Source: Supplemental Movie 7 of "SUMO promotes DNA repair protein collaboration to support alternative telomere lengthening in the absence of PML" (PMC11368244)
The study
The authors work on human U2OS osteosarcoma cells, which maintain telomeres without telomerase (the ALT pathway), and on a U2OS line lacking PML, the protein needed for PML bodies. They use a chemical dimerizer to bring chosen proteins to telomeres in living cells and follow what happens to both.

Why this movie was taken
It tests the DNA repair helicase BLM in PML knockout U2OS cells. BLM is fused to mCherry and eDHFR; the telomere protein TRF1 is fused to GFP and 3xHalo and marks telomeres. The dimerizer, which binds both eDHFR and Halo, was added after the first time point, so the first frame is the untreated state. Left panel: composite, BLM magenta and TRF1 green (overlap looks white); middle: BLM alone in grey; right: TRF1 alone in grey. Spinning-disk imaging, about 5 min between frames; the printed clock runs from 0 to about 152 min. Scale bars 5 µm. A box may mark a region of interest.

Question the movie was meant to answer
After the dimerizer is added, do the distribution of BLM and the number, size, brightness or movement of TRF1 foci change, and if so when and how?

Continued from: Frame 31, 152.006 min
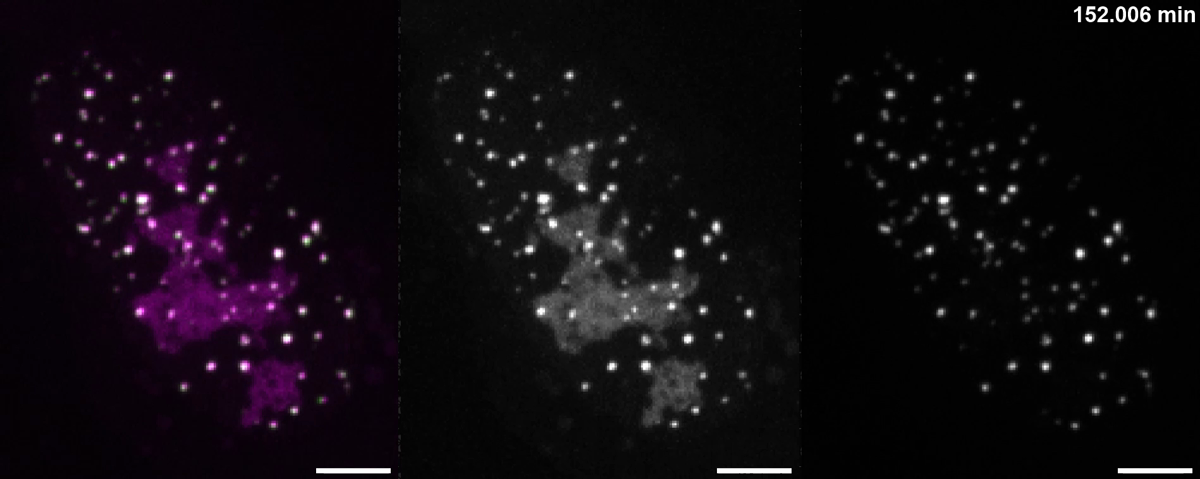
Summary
These ALT cells lack PML, so the dimerizer tests whether BLM tethered to TRF1 can change telomeres without that scaffold. At 0 min, BLM fills probable nucleoli and a dimmer nucleoplasmic pool, with no general enrichment at the scattered telomeres. Capture is just detectable at 4.6 min and strong at nearly all telomeres by 11 min. The nucleoplasm dims fastest, so the mobile pool is probably captured first. BLM on telomeres then rises more slowly to a plateau at about 65 min. Nucleolar BLM is about half its starting level at 152 min, but total BLM signal falls by a similar fraction, so bleaching may explain much of that loss.

Telomere joining mostly lags behind loading. One pair comes together by 11–15 min, and clear mergers follow from about 45 min, with approach, contact and rounding-up at two sites by 65 min and again at 120–142 min. At the best-measured sites, the merged focus keeps about the pair's combined TRF1 signal, supporting real joining. Other pairs touch and separate, so contact and lasting adhesion are distinct steps. Random chromatin motion probably brings BLM-loaded telomeres together, and something on them then holds some together. Thin TRF1 threads, some already present before loading, also extend, shorten and break into beads. Most telomeres remain dispersed at the end.

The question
The movie answers this partly. The change in BLM is clear: it is absent from most telomeres at 0 min, weak on about a third at 4.6 min, present on nearly all by 11 min and stronger by 65 min. TRF1 changes are local. Some foci merge into brighter, rounder ones. Countable foci fall modestly, from about 120 at 4.6 min to about 109 at 50–90 min and just under 100 at the end, but the last drop is largely a step at 95 min that fits a focus change. In the study's movie of a tethered SUMO3 mutant that cannot bind SIMs, the count also dips slightly, so the count alone does not show clustering. Foci do become rounder: clearly elongated ones fall from about three in ten at 4.6 min to about one in ten later, a change not seen with the SUMO3 mutant. This probably reflects compaction as well as joining. Movement is mostly short-range; any change in mobility needs tracking. With one cell and no matched BLM-free or helicase-dead control, the movie cannot show that BLM causes the joining.

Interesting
1. TRF1 chains are present at 0 and 4.6 min, before substantial BLM loading; they straighten into threads by 11–15 min, and some later carry BLM. They are therefore probably telomeric chromatin already extended, which BLM may coat or help compact. I am confident that they precede loading, less so of what they are. Image before treatment in 3D, compare helicase-dead BLM with eDHFR alone, and stain for single-stranded telomeric DNA and RPA.

2. Some contacts reverse: the pair just below the large nucleolus repeatedly joins and separates, while the boxed focus stays single after 65 min. Lasting adhesion may need further bonds, such as SUMO-dependent interactions or recombination intermediates. I am moderately sure of both the reversals and the lasting joins, but not of what bonds them. Track telomeres in 3D at faster intervals, with SUMO or RAD52 inhibited.

3. Nucleoli reshape, with a gap, a strand that gives way at the end and a more porous lower body, while losing about half their BLM signal. BLM is known to promote rRNA transcription (PMC5042399), so drawing it away might disturb rDNA activity, but normal dynamics, bleaching or phototoxicity could explain it; my confidence is low. Compare imaged cells without dimerizer, using nucleolar markers and nascent rRNA labelling.

